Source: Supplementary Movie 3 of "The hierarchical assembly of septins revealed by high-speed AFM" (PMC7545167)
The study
The authors use HS-AFM to film purified, recombinant budding yeast septins on surfaces in buffer, and vary salt, pH and septin concentration. The basic unit is the rod, a linear complex of eight subunits (Cdc11-Cdc12-Cdc3-Cdc10-Cdc10-Cdc3-Cdc12-Cdc11), about 32 nm long; one subunit is about 4 nm.

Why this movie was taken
It belongs to a pair of movies (2 and 3) of septins without monovalent salt. The methods suggest the buffer was 25 mM HEPES-NaOH pH 7.5, 2 mM CaCl2 and 0.5 mM BME. The support is probably mica, but this is not stated for this movie. There are no cells, dyes or fluorescent markers: colour shows height, and brighter normally means taller. It is a single, very small panel; the printed clock runs from 0 to 22 s over 23 frames, about 1 s per frame. No scale bar is visible in the frames seen, and the scale is not given.

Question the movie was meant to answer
Without monovalent salt, what happens over time to the size, shape and position of septin objects on the surface?

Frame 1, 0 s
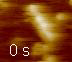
Yeast septins assemble from a rod of eight subunits, with Cdc10 paired at the centre and Cdc11 at each end. In the cell, rods join end to end through Cdc11 and pair sideways into the filaments and higher-order arrays that scaffold the bud neck. Contacts between rods are salt-sensitive: in other work, high salt keeps rods separate, while low salt favours filaments. Here purified septins lie on a surface with no monovalent salt, so little ionic screening weakens their charge-based contacts with each other or with the support. Calcium could also bridge negative protein to mica, if mica is the support. The movie asks whether septins held this way grow, shrink, bend or move over seconds.

At the start, one septin object lies adsorbed as a nearly straight, elongated body, about four times longer than wide and taller than its surroundings. This shape would suit a single rod broadened by the tip, but without a scale a short filament or paired rods remain possible. Its uneven height hints at several lobes, perhaps subunits or groups of them, though scan-line streaking makes counting unsafe. Lower, rounder material nearby is probably more septin, either small pieces or loosely held complexes. One frame cannot show whether any of it is mobile or exchanging.

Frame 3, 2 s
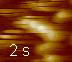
The septin object is swinging on the surface while staying anchored at one end. Its lower end keeps its place, but the rest pivots by roughly 30°, turning a nearly straight body into one with a bend close to the anchored end. Neighbouring septin patches barely shift, so this is not drift of the whole field. At 1 s the far end is already broken up and displaced while the remainder holds its old line, suggesting that this end loosened first. Overall length is about the same before and after, which favours reorientation and bending over loss or addition of rods.

Attachment is therefore uneven even without salt: one end grips firmly while the other probably binds through weak contacts that break and re-form. The bend could reflect a flexible joint within or between rods, or motion during the line-by-line scan. Thermal motion may drive the swing, though a push from the tip is possible. Brief streaks on the side it swung toward may be loosely held septin.

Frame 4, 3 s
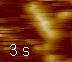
The septin object has swung back, so its movement is reversible. Within about a second the free part turned roughly 30° toward its starting line while the anchored end stayed put. The bend near that end is gone and the body is again nearly straight, with about the same length. Neighbouring septin patches largely hold their places.

This recovery argues against a permanent kink or break and fits a stiff body on a tight attachment, with a compliant region near the pivot. The bend could still partly reflect motion during the scan. The free part probably lost its weak surface contacts and made new ones closer to its original position. A swing in both directions suits thermal motion better than a steady one-way push by the tip, though tip contact could still help free it.

Streaks persist on the side the object has left, so some probably come from separate, loosely held septin. Nothing shows a rod being added or lost.

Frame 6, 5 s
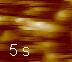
The septin object holds its line through 4 s, then swings about 45° by 5 s, in the same direction as its earlier excursion but farther. Its free part now lies nearly along the scan lines, while the anchored end stays in the same neighbourhood but shifts by up to about the object's width. The septin patch below stays put, so this is not whole-field drift, and the earlier "firm" anchor now looks more like a tight contact that can slip or roll. A pause followed by a jump suits weak contacts that hold for a second or two and then fail together.

The free end now looks forked and drawn out, with low material left where it lay before. Paired rods could be splaying, or loose septin could be touching the tip of the object. However, a body moving while scanned lengthwise would also look doubled and stretched, so this is not evidence of growth. The patch beside it shifts at 4 s and returns, so smaller septin pieces are probably mobile too.

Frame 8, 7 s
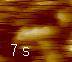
The septin object gathers its forked end back into one body, then keeps turning the same way. By 6 s the two prongs have given way to a single tapered end and the extra length is gone, with no separate piece of matching size left behind. The fork and stretching at 5 s were therefore probably motion during the scan or a brief contact with loose septin, rather than growth or lasting separation of paired rods.

The orientation holds until 6 s; by 7 s the free end has swung roughly 20° further, past the scan-line direction. The opposite end moves much less, slipping by about half the object's width, so the object is still pivoting on an imperfect anchor. The body is no broader and about a tenth shorter, but its free end is now blunt and curved where it had tapered, which could reflect flexibility or motion while it was scanned.

This wider swing suggests that no single orientation is strongly favoured by the surface. Weak contacts probably re-form wherever the free part settles, although the tip may help break them.

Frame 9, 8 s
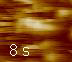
The septin object has reversed again: its free end swings back by roughly 20° between 7 and 8 s, to about the orientation it held at 5 to 6 s. The opposite end stays within about one object width, and the septin patches below keep their places, so this is another pivot about the same attachment rather than drift. A second reversal strengthens the case for thermal back-and-forth motion on weak, re-forming contacts, though tip contact could still trigger individual jumps.

The curve at the free end has gone and overall length is little changed, so that curve was either a brief flexing or movement during the scan. The free end now looks broad and smeared while the anchored end is more compact, as expected if the far end is still wobbling as it is imaged. Low, streaky material beside it may be loose septin or the same wobble, and does not show rods being added. The smaller patch beyond the anchored end is slightly displaced, so it is probably loosely held too.

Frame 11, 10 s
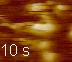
The septin object now shows a shorter firm body, the first clear change in its length. By 9 s its tall part has drawn in to about three-quarters to four-fifths of its former length, tapering into a thin edge, with only a low lobe where the free end lay. By 10 s the tall part is down to about 60% and that lobe has become faint streaks. The rest of the body does not become taller, so it has not simply gathered up the missing material. The anchored end stays within about one object width, and the body tilts at 9 s and then turns back along the scan lines, so it still pivots.

The free part may have come off at a weak joint, within a rod or between rods. It could equally still be attached but lifting or wobbling faster than the scan can follow, which the streaks favour. Its return at full length would rule out a lasting break.

A compact patch has appeared on the far side of the object by 10 s. At 9 s a similar patch lay nearer, beside the one beyond the anchored end, and it is gone from there at 10 s. A loose septin hopping between sites is therefore at least as likely a source as the lost piece, though no continuous path shows either. The patches beneath largely hold their places, which argues against drift.

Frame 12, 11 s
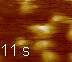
The septin object shortens a little more while the smaller septin pieces around it rearrange. Its tall body keeps its orientation and height but is now about three-quarters of its 10 s length and narrower, with a thin, tapered free end, and the streaks that filled the space beyond that end have gone. This weakens the earlier preference for a still-attached part wobbling too fast to scan, and makes detachment more likely, although a part lifted clear of the surface could also go unseen. The extra narrowing need not be further loss of septin, because a body that tilts or meets the tip differently for one scan would also look slimmer.

A compact patch now sits beyond the free end, offset to one side, where there was only low, streaky material at 10 s. It may be the lost part settling or loose septin landing; no visible path decides between them. On the other side, two patches have apparently moved, one of them now close to the anchored end with only a faint low link, too weak to show binding. The patches beneath the object hold their places, so this is not drift: small pieces probably hop between weak contacts while others stay bound.

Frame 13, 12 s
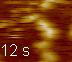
The septin object breaks its two-second rest along the scan lines and swings by roughly 45°, back to a steep line like those before 5 s. The end beside the old anchor shifts by no more than about one object width, and the two patches beneath it stay put, so weak contacts along the free part probably failed together while the anchor held.

The tall body recovers most of the length and all of the width it lacked at 11 s, so that narrowing was probably not a further loss of septin; it is again a little over half its starting length, now with two lobes. A lower lobe lies just beyond its free end, at a bend, and including it would restore about four-fifths of the original length. The missing part may have settled back on the surface, so detachment at 9 to 10 s is less secure than I suggested. Equally, loose septin may have landed there: the compact patches that flanked the object at 11 s have gone from those positions, and streaks on the free-end side suggest mobile pieces. Only a lobe that turns with the body in later swings would support a real connection.

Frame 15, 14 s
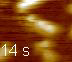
The septin object turns back by nearly 30° toward the scan lines by 13 s and then holds that line, but this time it slides as well as turns. At 13 s the whole tall body has moved by more than half its width toward its free end; by 14 s it has moved back by about half a width, with the lobe beyond the free end now in line with it and close to its 12 s position. No single end stays fixed, so the old anchor has loosened and surface grip probably shifts along the object as weak contacts break and re-form.

The aligned lobe restores about four-fifths of the original length, which favours one body with a flexible joint over loss of a part. The lobe faded to low streaks at 13 s and did not clearly turn with the body, so a separate piece remains possible.

A much taller septin assembly now lies beyond the free end, where only a lower patch was seen at 13 s. Tall material already touched the edge of the field near there at 13 s, so the assembly, perhaps several rods together, probably shifted in from outside. The patches below the object stay put.

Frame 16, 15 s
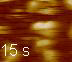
The septin object turns by nearly 30° more and now lies almost along the scan lines, leaving behind the lobe that had been aligned with it. The tall body keeps about the same length, and its once-anchored end stays within about half an object width, so it is still turning on a loose grip. The lobe neither turns with it nor remains in place, and the surface where it would now lie is low. My 14 s preference for one body with a flexible joint therefore looks weaker; the lobe was more likely loose septin, though an attached part lifted off the surface is still possible.

The much taller assembly beyond it has gone too, leaving two lower patches nearby. It may have broken up or moved back out of view, and one patch could even be the lobe; no path shows which. The septins beneath the object stay put, so retention still differs sharply between neighbours, even without salt.

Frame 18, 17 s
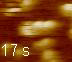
The septin object holds its place at 16 s with only a slight tilt, then gains a tall lobe by 17 s at the end pointing away from its probable anchor. The original body keeps its length and position, but with the lobe the whole is about 1.5 times longer and bent where they meet, close to the full length seen before 9 s.

This revives the possibility of one body with a flexible joint, whose far part had lifted or moved too fast to image. However, low septin material lay farther out on that side at 15 to 16 s and is gone at 17 s, so a loose piece may have moved in and touched the end. The lobe's line-by-line streaks suggest that it is still moving, so lasting end-to-end assembly is not shown.

Other septins beyond the body also shift or become taller, while the two patches beneath it stay put, so only some contacts are weak.

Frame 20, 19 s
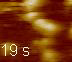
The septin object loses its end lobe again, then turns by roughly 30°. At 18 s its tall body stays along the scan lines at much the same length, with only low streaks where the lobe lay. A compact patch sits beside the septins below, and it is gone by 19 s. It could be the lobe briefly landing there, but no path links them. A firm end-to-end joint at 17 s is therefore unlikely, though an attached, lifting part is not excluded.

By 19 s the body tilts, with both ends moving by rather more than half its width, so it turns near its middle rather than on a fixed end. Another lobe now lies beyond the raised end, roughly in line but across a low gap. It could be the flexible part settling back, but septin material already reached this place at 18 s, so a neighbour moving in is equally plausible. The tall assembly on the opposite side leaves most of the field, while the patches beneath stay put.

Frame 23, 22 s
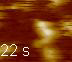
The septin object turns by roughly 35° between 19 and 20 s, then holds this steep line to the end. Its tall body keeps much the same length, but shifts by about half its width toward the septins beneath, so it rotates and slides rather than turning on a fixed end.

The lobe beyond the raised end does not turn with it: septin stays near the old place at 20 to 21 s, then disappears by 22 s. This favours a separate, loosely held neighbour over a flexible part of the body. The other end now meets the upper patch beneath, forming a bent, nearly continuous outline for three frames. The contact may help hold the body, but tip broadening could merge close neighbours, so binding is not shown.

Over 22 s, the septin object changed orientation repeatedly but remained near one place, with no lasting growth. Without salt, some septin contacts hold while others probably break and re-form within seconds, perhaps helped by the tip.

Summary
Septin rods join through contacts between their subunits, and charge affects both those contacts and their grip on a surface. Here, without monovalent salt, one elongated septin object stayed adsorbed near one place but kept changing orientation. It pivoted about one end, bending at 2 s and recovering at 3 s, then swung almost along the scan lines by 5 s, went further at 7 s and reversed at 8 s. Pauses between jumps suggest that weak surface contacts held, failed and re-formed, through thermal motion, tip contact or both.

Between 8 and 10 s its tall body shortened to roughly 60% of its former length without becoming taller. It looked shorter still at 11 s but recovered from that dip at 12 s. Lobes beyond its end at 12, 14, 17 and 19 s did not reliably turn with it, so they were more likely loose septin than a hinged part, though a hinge is not excluded. From 13 s it slid as well as turned, and from 20 to 22 s held a steep line touching a septin beneath. Two septin patches there largely kept their places while others came and went.

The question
The movie answers this partly. Position: the object stayed near one place but rotated repeatedly (largest turns at 2, 3, 5, 12, 13, 15, 19 and 20 s, about 30 to 45° each), with later sliding of half its width or more. Shape: it was straight or bent, with brief forking at 5 s that probably came from motion during the scan. Size: the tall body shortened between 8 and 10 s and stayed at a little over half its starting length; lobes at 14 and 17 s made it about 1.5 times longer only briefly, and no lasting growth appeared. The bent outline at 22 s includes a neighbour, so it is not clear assembly. Without a scale or a salt comparison in this movie, neither rod number nor a salt effect can be judged.

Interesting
1. The object shortened and did not lastingly regain its length. A rod or rod pair may have broken at a weak joint, or part may have lifted off the surface. In the companion no-salt movie (Supplementary Movie 2) another septin object also shrank to a compact body at 9 s, regained a lobe from 13 to 16 s and lost it again, so end pieces that come and go are not peculiar to this object. Confidence is moderate for shortening, low for breakage. Calibrated lengths, lower tip force and rods with altered Cdc10 or Cdc11 contacts could separate these.

2. The object paused, jumped and reversed, and no one end stayed its pivot. Attachment may move among several weak sites along a rod. I am confident about the turning, less so about its cause. Changing tip force, scan speed and scan direction would test tip-driven motion.

3. Neighbouring septins differed in retention: two patches beneath the object stayed for 22 s while others shifted or vanished within seconds. Calcium bridges, surface defects or different complexes could explain this. Confidence is high for the difference, low for the cause. Removing calcium, changing the support and measuring residence times for many pieces would test it.

